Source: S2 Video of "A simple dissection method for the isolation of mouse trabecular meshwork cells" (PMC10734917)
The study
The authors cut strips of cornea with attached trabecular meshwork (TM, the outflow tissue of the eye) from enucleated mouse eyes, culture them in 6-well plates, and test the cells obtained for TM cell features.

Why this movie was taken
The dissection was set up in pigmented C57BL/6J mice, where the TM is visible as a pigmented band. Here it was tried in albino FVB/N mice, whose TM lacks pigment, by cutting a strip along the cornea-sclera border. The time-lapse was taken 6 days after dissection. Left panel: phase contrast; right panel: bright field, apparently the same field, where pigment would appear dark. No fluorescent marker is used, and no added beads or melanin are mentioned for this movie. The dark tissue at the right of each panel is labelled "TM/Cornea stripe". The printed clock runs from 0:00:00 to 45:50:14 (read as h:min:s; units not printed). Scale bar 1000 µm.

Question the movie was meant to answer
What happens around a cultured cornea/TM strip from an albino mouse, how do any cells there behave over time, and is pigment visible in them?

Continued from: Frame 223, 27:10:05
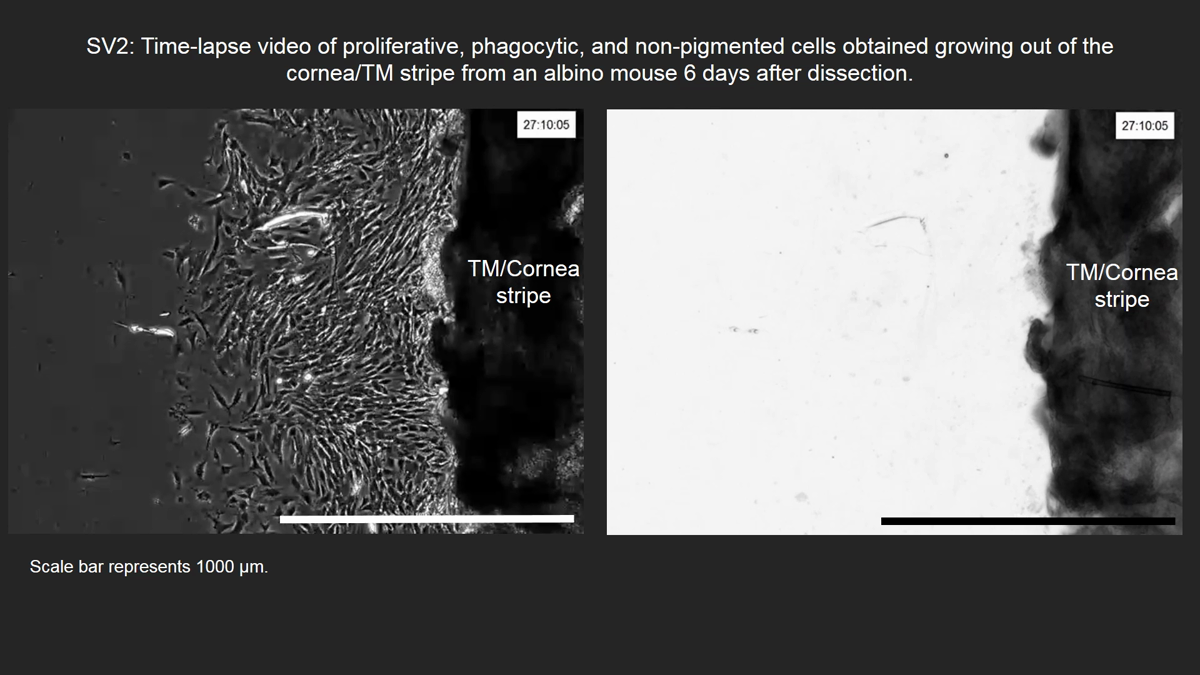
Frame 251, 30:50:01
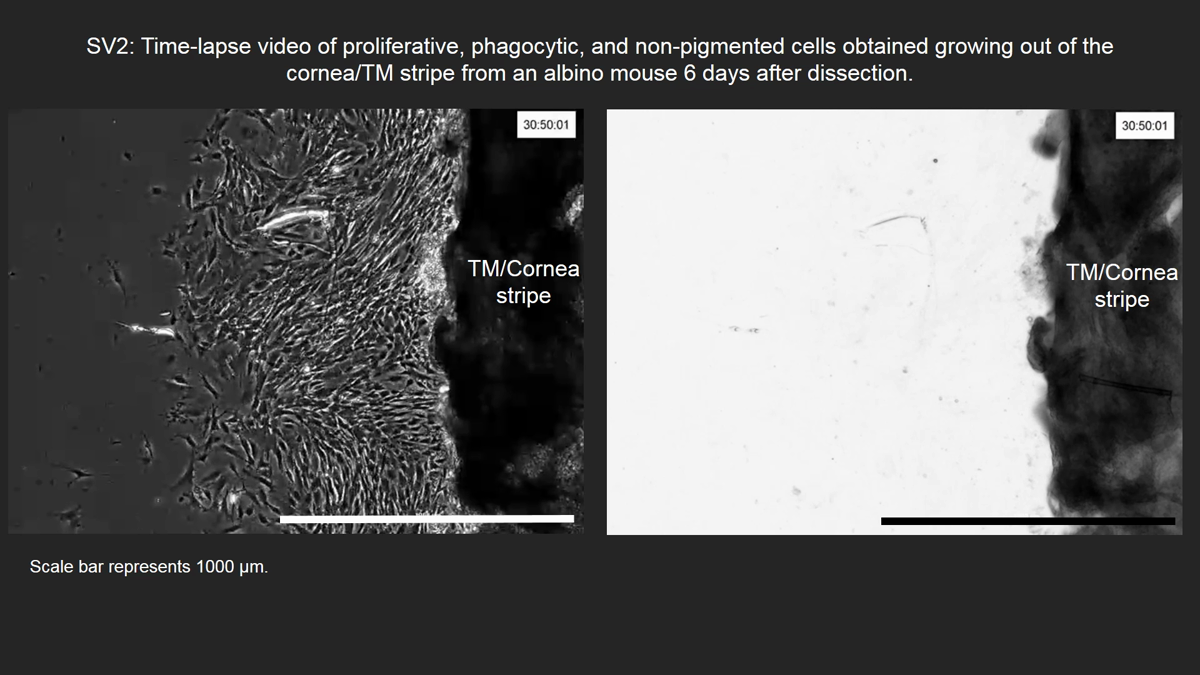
The outgrowth is packing rather than advancing: the middle front stays near 900 µm from the strip, while spindle and branched cells fill the sparse upper and lower fringes, evening up the margin. The lower fan grows denser, its cells still in parallel arrays, and cells ring a bay of bare plastic that persists at the lower front. Division and crawling probably both supply this filling.

The cell that was dividing alone ahead of the upper front flattens from 27:20 into two dark bodies side by side, still close together two hours later: sister cells that stay in contact, or less likely one cell with two nuclei. Two bright rounded neighbours in the lower sheet persist to 27:50, only one stands out at 28:20, and neither does by 29:00, fitting division or respreading in the crowd.

The small-particle patch keeps its pattern despite cells at its edge, and the large fragment also remains. A better candidate for uptake is the single dark speck over the upper sheet in bright field, which creeps outward about 40 µm while fixed debris stays put. A cell may be carrying it, inside or stuck to its surface. The cells themselves still show no obvious pigment.

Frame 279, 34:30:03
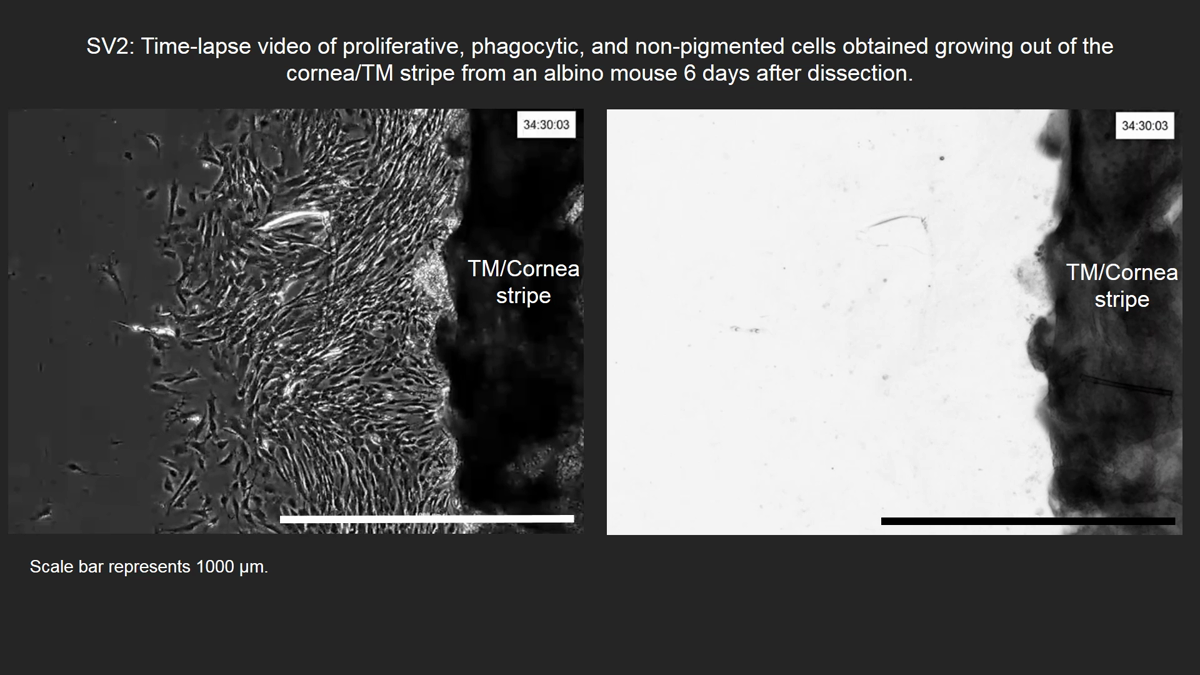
The outgrowth is advancing again through a loose fringe: over 3 h 40 min the leading cells move from about 900 to 950-1000 µm from the strip, while parallel streams stay dense behind them. At the lower front, spindle cells crawl into the bare bay around the small-particle patch, narrowing it unevenly. Growth behind probably supplies cells, and free space favours crawling at the margin.

Near the centre of the lower fan, a bright cluster is clear by 32:40 and persists to 34:30. That is longer than most roundings here, so it is more likely piled-up cells or trapped material than a single mitosis. Shorter-lived bright bodies elsewhere fit division: one rounded cell low in the front draws out lengthwise at 31:20 and parts into two darker bodies by about 31:40.

Front cells now reach the inner end of the large fragment, and a bright body sits by the small particles, but both deposits remain. The dark bright-field speck has moved back about 25 µm toward the strip. This reversal fits a crawling cell carrying it, though not necessarily inside. The cells still show no obvious pigment.

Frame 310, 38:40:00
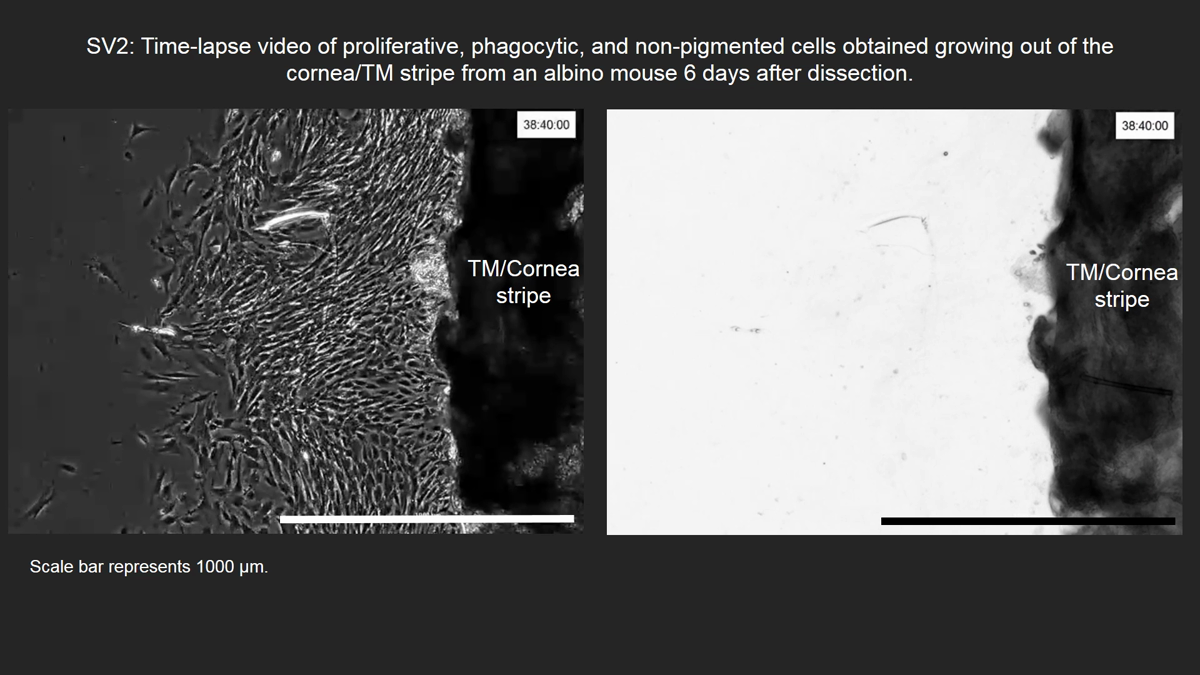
The outgrowth pushes forward on a loose fringe while its interior stays packed: over about 4 h the leading cells go from 950-1000 to roughly 1050 µm from the strip. The lower front changes most. Just below the large fragment, cells become long and slender, lying side by side and pointing outward, as crawling cells do when they polarise into free space. Near the lower strip edge, cells look shorter and more closely packed, probably from crowding.

The bright cluster at the fan's centre fades after about 36 h, leaving only a compact bright granule near its site at 38:40. Most of the cluster was therefore probably piled cells that respread, but the granule may be trapped or carried material. By 38:00, bright bodies group in the lower and upper sheet, mostly gone 40 min later, again fitting division, although daughters are hard to follow in this crowd.

More cells lie over the small particles, yet part of their pattern and the large fragment remain. A small angular particle at the upper middle front, touched by cells for hours, is overlain by about 37:20 and cannot be told from them by 38:30; it may be covered, dragged or taken up. The dark bright-field speck shifts only about 20 µm. The spread cells show no visible pigment.

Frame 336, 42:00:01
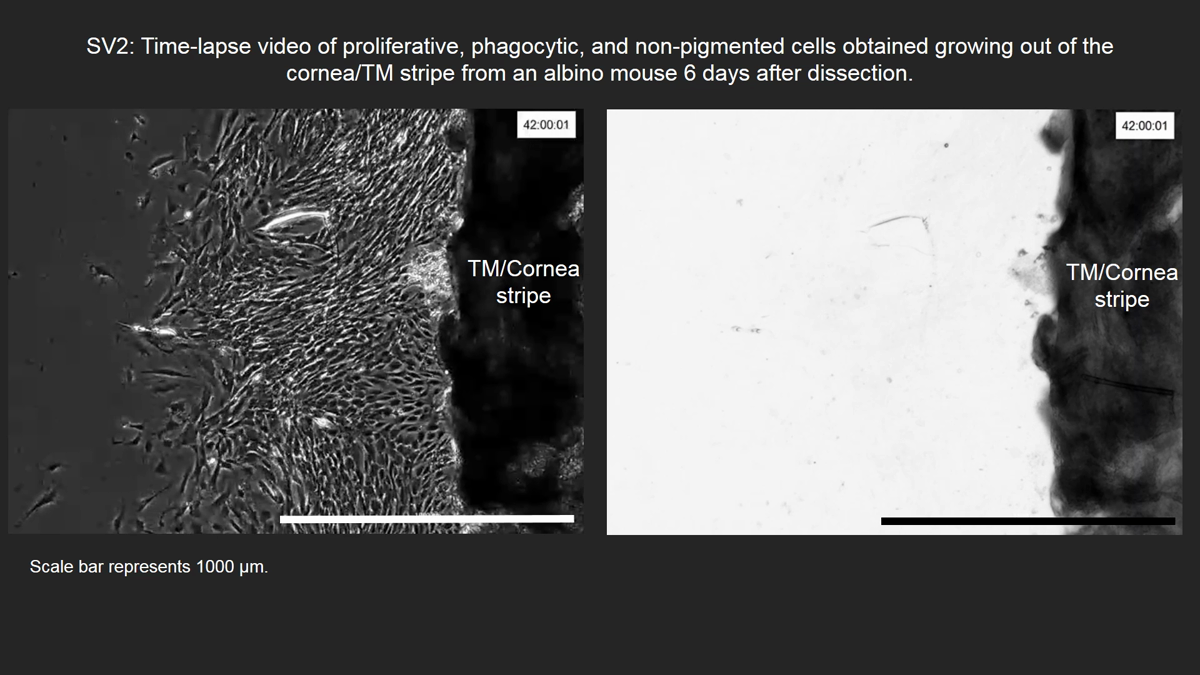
The outgrowth pauses at the margin while its interior keeps packing and turning over: leading cells stay about 1050 µm from the strip. The slender cells below the large fragment still point onto open plastic but gain little ground. Beside the lower strip, the short, closely packed cells now form a broader zone, probably because crowding limits elongation. A second cell type cannot be excluded by shape; human TM explants also release both cobblestone-like and spindle cells (PMC6667097).

Rounded, bright bodies become numerous in the lower sheet and front from about 40:50, peak near 41:30 and are still common at 42:00, fitting a burst of division. By 42:00 a bright cluster reappears near the fan's centre, making this crowded spot a recurrent site of piling or rounding.

The strongest hint of particle handling comes at the lower front. The small-particle scatter, fixed since the start, still shows part of its pattern at 40:20. Cells then contract and spread over it, and by 41:30 to 42:00 its pattern is lost among a broad, thin cell and dark granular lumps, while the large fragment keeps its form. The cells have probably dragged or gathered the particles, perhaps engulfing some, but internalisation is not resolved. The dark bright-field speck shifts about 30 µm parallel to the strip. The spread cells still show no pigment.

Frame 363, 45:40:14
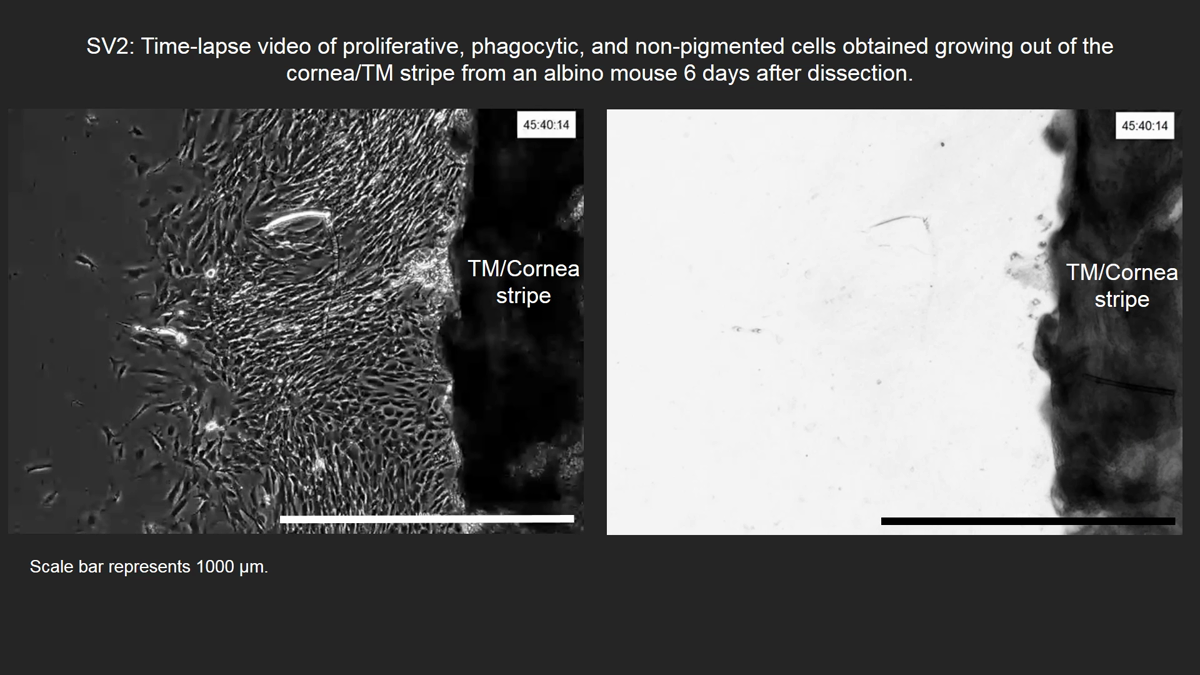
The outgrowth keeps remodelling as the interval ends: most of the front stays near 1050-1100 µm from the strip, while a few cells at the lower front reach about 1150 µm and the looser ground behind them fills. The fan-centre cluster present at 42:00 has largely faded by 42:40. Division is directly visible at the lower front, where a spindle cell rounds up at 43:10, lengthens at 43:30 and has become two flattened neighbours by 44:00.

Where the small-particle scatter lay, a compact cell beset with dark and bright granules is left by 42:40; it then elongates with granules still at its side. It has probably gathered former particles, on its surface or inside, and this is the best candidate for phagocytosis in the movie, short of proof. The clump beside the strip keeps its place and its bright-field outline widens slightly; the dark-rimmed bodies around it may be dead cells or debris.

A cell touching the large fragment's inner end rounds into a bright ring by 45:10 and is two-lobed by 45:30, probably dividing, while the fragment stays intact. The dark speck barely moves. The spread cells still lack visible pigment, as expected for an albino strip, but their TM identity cannot be settled here.

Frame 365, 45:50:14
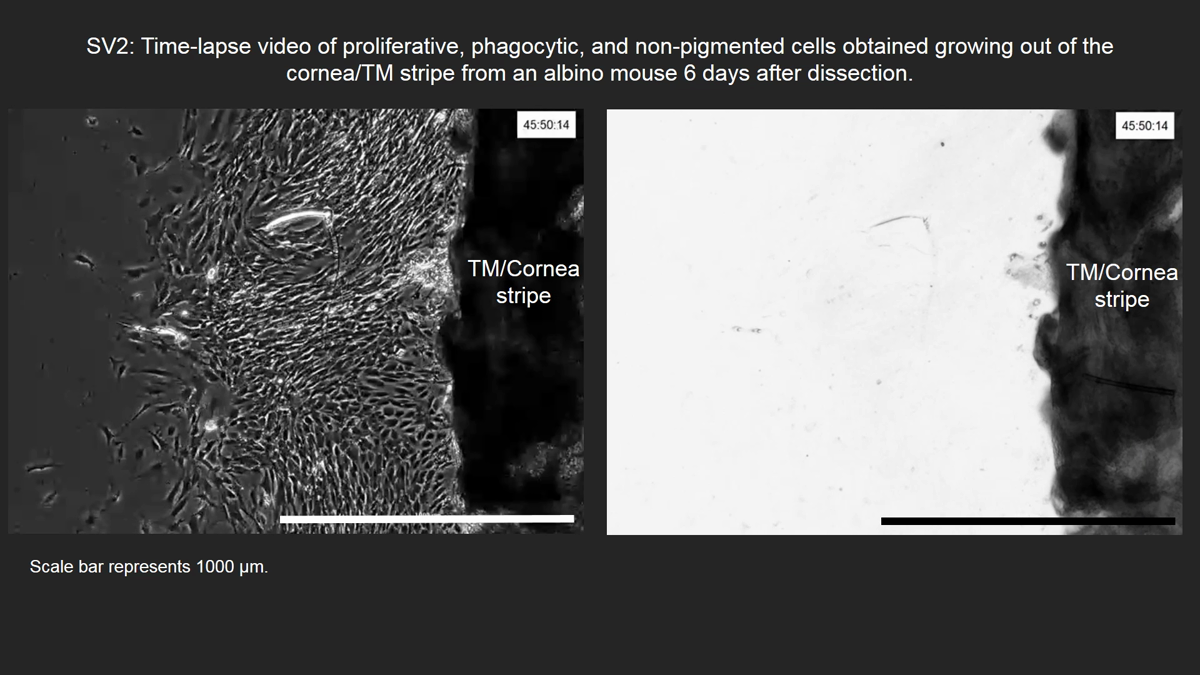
In these last 10 minutes the outgrowth barely changes: the bulk of the front stays about 1050-1100 µm from the strip and the parallel streams hold, as expected for cells that crawl and remodel over hours. Only the rounded cells differ visibly. The one against the large fragment's inner end now looks like two adjoining bodies, one with a dim, clear centre, which fits two daughters just separating; the fragment is still intact. Another, in the middle front, goes from a ring to slightly elongated, as a mitotic cell would on its way to division.

Over nearly 46 h, the albino strip supported a sheet whose edge gained roughly 300 to 400 µm in its upper and middle parts, more than 500 µm in the initially lagging lower part, and which grew much denser. Rounded cells that split into pairs show proliferation alongside migration. Phagocytosis, named in the movie's title, is suggested by the particle scatter that cells broke up and by the wandering dark speck, but not proven. The spread cells show no visible pigment; confirming them as TM cells needs marker or functional tests.

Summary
The albino cornea/TM strip works as an explant: cells leave the cut tissue, crawl over plastic, divide, and align with neighbours as space runs out. At 0:00 a loose sheet of spindle and branched cells reached about 650 µm from the strip in its upper and middle parts, but only about 450 µm below. It first filled its gaps, then crept forward to about 800 µm by 15:40, with crowded cells forming oblique streams and a lower fan. By 23:40 a loosened fringe reached nearly 900 µm. Later advances alternated with infilling, reaching about 1050 µm by 38:40 and little more by 45:50. The edge gained about 300 to 400 µm in the upper and middle parts and over 500 µm in the lower part, on average roughly 8 µm per hour, while lone scouts ranged to about 1200 µm. Cells rounded and respread repeatedly, usually within an hour, and several visibly split in two (for example 8:20 to 9:30, 26:20 to 27:30, 43:10 to 44:00). Continued emigration from the strip may also add cells. Near the strip, late cells became shorter and closely packed.

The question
The movie answers most of this. It clearly shows that an albino strip yields a motile, expanding outgrowth (compare 0:00, 15:40, 23:40, 38:40 and 45:50), and that its cells proliferate, since individual rounded cells separate into pairs. The spread cells have no visible pigment: they nearly vanish in bright field throughout, whereas cells from the pigmented strip in the companion movie stand out dark. The dark strip is probably thick tissue, and isolated specks are not evidence of cell pigment. Phagocytosis is suggested but not demonstrated. Cells touch the large fragment without altering it, but the small-particle scatter, fixed for 40 h, loses its pattern under cells between 40:20 and 42:00 and leaves a granule-bearing cell; dragging and surface attachment remain possible. TM identity cannot be judged from shape; corneal stromal or scleral fibroblasts remain possible.

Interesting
1. One opaque bright-field speck, about 13 µm across, wanders within the upper sheet from the first hours and travels roughly 180 µm net, mostly parallel to the strip, while fixed debris stays put. With the late break-up of the particle scatter, this suggests cells carry particles, inside or on their surface; moderate confidence in carriage, low in engulfment. Test with pH-sensitive beads, membrane label and confocal imaging, with actin inhibition as a control.

2. The lower fan forms by 15:40, and bright clusters recur within about 150 µm of one another near its centre around 20:00, 32:40 and 42:00. Converging cell alignments may concentrate compression, causing piling or rounding, but drifting clumps crossed the same area and one compact granule persists there. Confidence is moderate for recurrence, low for mechanism. Test with orientation mapping, traction microscopy, and division and death reporters.

3. By 38:40 to 45:50, short, closely packed cells border the lower strip while slender cells persist elsewhere. Crowding is one explanation, but human TM explants also release cobblestone-like as well as spindle cells (PMC6667097), so a second population is possible; confidence is low. Test by tracking lineages, replating at low density, and staining for TM, corneal endothelial, epithelial and stromal markers, plus dexamethasone-induced myocilin, reported to separate TM cells from corneal and scleral fibroblasts (PMC6667097).

